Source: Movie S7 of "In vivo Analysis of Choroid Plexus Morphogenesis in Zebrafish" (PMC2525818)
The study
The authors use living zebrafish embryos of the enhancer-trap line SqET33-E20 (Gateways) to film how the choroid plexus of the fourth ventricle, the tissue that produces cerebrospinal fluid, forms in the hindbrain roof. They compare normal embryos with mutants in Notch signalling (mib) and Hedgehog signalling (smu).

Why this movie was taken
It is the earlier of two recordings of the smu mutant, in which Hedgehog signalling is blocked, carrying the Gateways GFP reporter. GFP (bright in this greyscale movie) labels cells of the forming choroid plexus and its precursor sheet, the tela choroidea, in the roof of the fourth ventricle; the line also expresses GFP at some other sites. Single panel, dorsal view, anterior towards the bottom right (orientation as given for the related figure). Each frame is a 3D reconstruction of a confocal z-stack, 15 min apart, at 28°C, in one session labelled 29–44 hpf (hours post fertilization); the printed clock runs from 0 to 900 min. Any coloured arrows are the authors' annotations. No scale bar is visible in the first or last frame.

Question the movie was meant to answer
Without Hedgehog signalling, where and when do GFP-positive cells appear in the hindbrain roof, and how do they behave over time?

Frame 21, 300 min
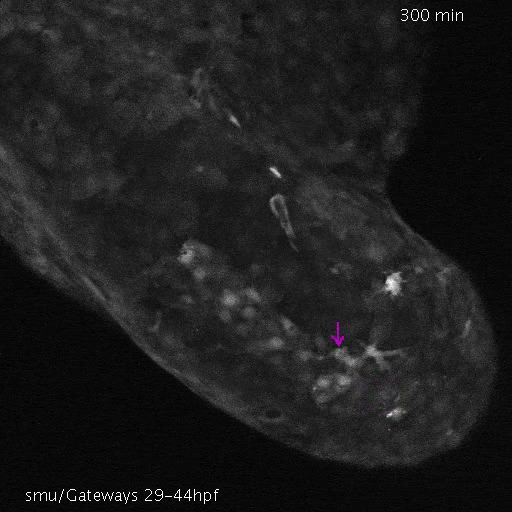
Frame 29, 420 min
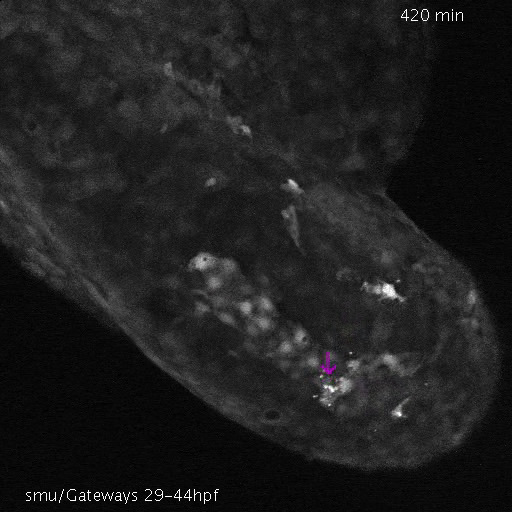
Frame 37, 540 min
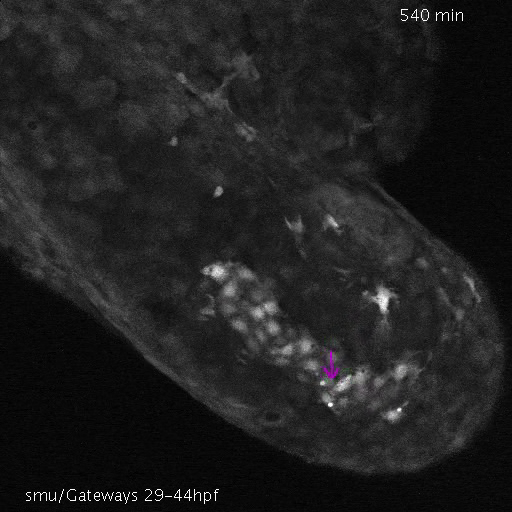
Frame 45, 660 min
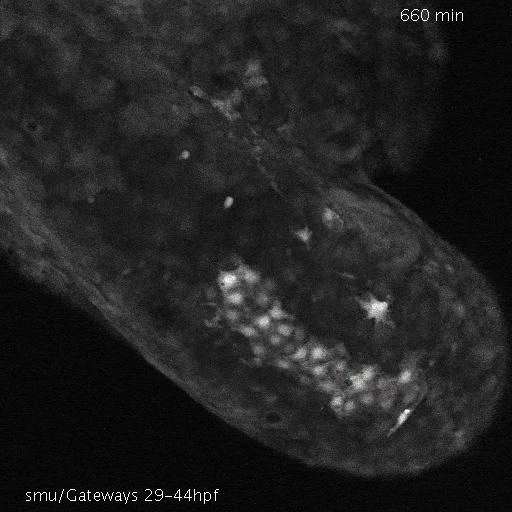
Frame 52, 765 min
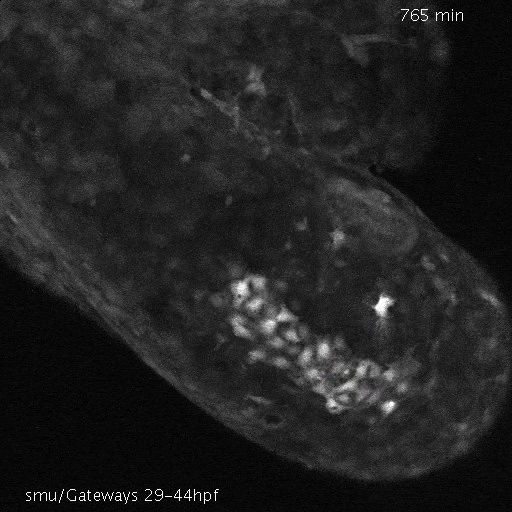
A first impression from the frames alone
A faint, persistent bridge joins the motile cell to the anterior roof field, and the cell's long processes run along it. Seen: a dim, diffuse streak occupies the gap between the motile cell and the formerly star-shaped cell at about 225-420 min, and again at 435-555 and 690-765 min. It is present both when the motile cell has a process there (375-405, 480 min) and when it has none (for example 360, 420, 450 min). At 720-765 min it looks like a striated fan hanging from the cell body. It is lost at about 840 min, when the cell sends a probe in another direction. The notes mention only a fan at 765 min. Inference: the two early neighbours separated by 135 min but may stay joined by a thin membrane veil or tether. Alternatively, the cell probes along a fixed structure such as a vessel, roof fold or radial scaffold. Either would make the 'surveying' directional rather than random. Out-of-focus light under a bright cell is the main alternative.

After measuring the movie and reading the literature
Faint "bridge" is mostly a stationary dim patch
A faint glow that seemed to tie a roaming cell to the developing choroid plexus is mostly a dim patch that stays put while the cell moves, so it looks more like background tissue lying in the gap than a tether.

What could not be tested comes first: the z-stacks are not available, so the depth and tissue layer of the streak are unknown. Tissue drift also leaves open whether the patch seen at the start is the same object as the later one.

In this smu embryo a bright, branched cell leaves a star-shaped neighbour and hovers beside the narrow roof band. The first reader saw a faint streak bridging the gap and proposed a tether, or a scaffold that the cell probes along.

The light in the gap is real: it exceeds its flanks in 39 of 39 frames, 19-57, and is plain in smoothed frames. But its main part does not behave as part of the motile cell. It stays at x 380 ± 1.7 while the cell wanders from x 377 to 394 and descends by over 40 px; in a kymograph it is an upright stripe crossed by the wandering track. At about 840 min, when the streak was said to vanish, a peak at the same x remains in 3 of 3 frames.

A similar patch sits at nearly these coordinates in the first five frames, before the bright cells approach. However, neighbouring skin drifts by 1 to 18 px over the first 20 frames, and the nearest window predicts a mismatch of about 9 px. That is supporting evidence, not proof. Nor is the patch average: only 1-5 of 21-27 other dim peaks match it per frame.

I read it as a weakly fluorescent background cell of skin or roof, projected into the gap, at about 0.75. Blur alone does not explain a fixed position. A tether should swing with the cell, although a sheet anchored at its far end is not fully excluded. A fixed guide is possible too, but the longest bright process points within 35° of the patch in 6 of 43 frames, no more than chance; a thin process does overlie it in frames 31-36. In a projection, overlap cannot be told from contact.

By eye no such bridge appears in S2, S3 or S8. S8 contains one thin process towards the plexus, about frames 6-28, which looks quite different.

The paper mentions patrolling cells but no bridge; in its enlarged Fig. 5C the gap holds only a very faint, unmarked patch. Veil cells (PMC6395062) are a real veil in this tissue, but not a link to a roaming cell. The finding is most likely a coincidence of projection and scores low.

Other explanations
1. Membrane veil or tether left when the cells separated. For: lies between them; real processes reach towards it in frames 25-28 and 31-37; its early presence is not proven. Against: its lower part does not swing with the cell, a peak remains when the cell turns away, no continuous bright line. A sheet anchored at the star-cell end could stay put while its upper end moved; the fainter upper part is too weak to exclude this. About 0.08.
2. Out-of-focus light of the bright cell. For: cell is near display saturation; glare adds next to the body, and contrast rises to 18-24 in frames 51-57 as the cell comes close. Against: fixed position; over frames 19-53 contrast is not related to summed cell brightness (rho -0.25, p 0.15) or distance (rho 0.23, p 0.18). About 0.05 for the patch itself.
3. A fixed structure with a role (vessel, roof fold, scaffold) guiding probes. For: it is fixed, among the stronger dim patches, and a process overlies it in frames 31-36. Against: blob-shaped, longest processes show no preference (6 of 43 frames). The paper places its dorsal vessel later and at the midline (Fig. 4). About 0.12; not excluded without z-stacks.

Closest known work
Nearest opened: PMC2525818 (source): same movie and line, reports patrolling cells (in Movie S3), not the streak. PMC6395062 (opened at selected passages): veil cells with membranous lateral veils at the edge of the zebrafish fourth-ventricle roof. Same tissue and a real veil; differs in being resident border cells, not a link to a roaming cell.
Not opened, search result only: PMC7479939, airinemes, long protrusions guided by macrophages in zebrafish pigment cells: real thin links, other tissue. PMC7758622, ventricular macrophages in mouse: a possible identity for the patrolling cell, untested here.
What is left as new: nothing that is shown; a dim patch of unknown layer.

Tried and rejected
One LoG window over all frames jumped onto bright neighbours before frame 22 and onto the motile cell from about frame 36; kymographs, column centroids and frames 24-35 were used instead. The control-stripe tracker failed. Two of five neighbour tracks (B, D) jumped and E has no width; D's width is a static measurement. Whole-region registration was inconsistent. Local registration worked frame to frame (mean r 0.82-0.95) but showed unequal drift, up to 18 px by frame 20, so my earlier statement that the patch certainly predates the cell is withdrawn to 'a similar patch'. The first dark-hole tracker looked in the wrong place; corrected, the hole moves from (409,275) to (413,273) by frame 20. The first script failed on syntax. 
My earlier 'ordinary in strength' is narrowed: it is among the stronger dim patches.
Side check: in S8 a ridge measurement follows a thin process towards the plexus, y 302 to 315 in frames 6-28 (images). It is one process in one embryo; the detector moves to other objects after frame 28.

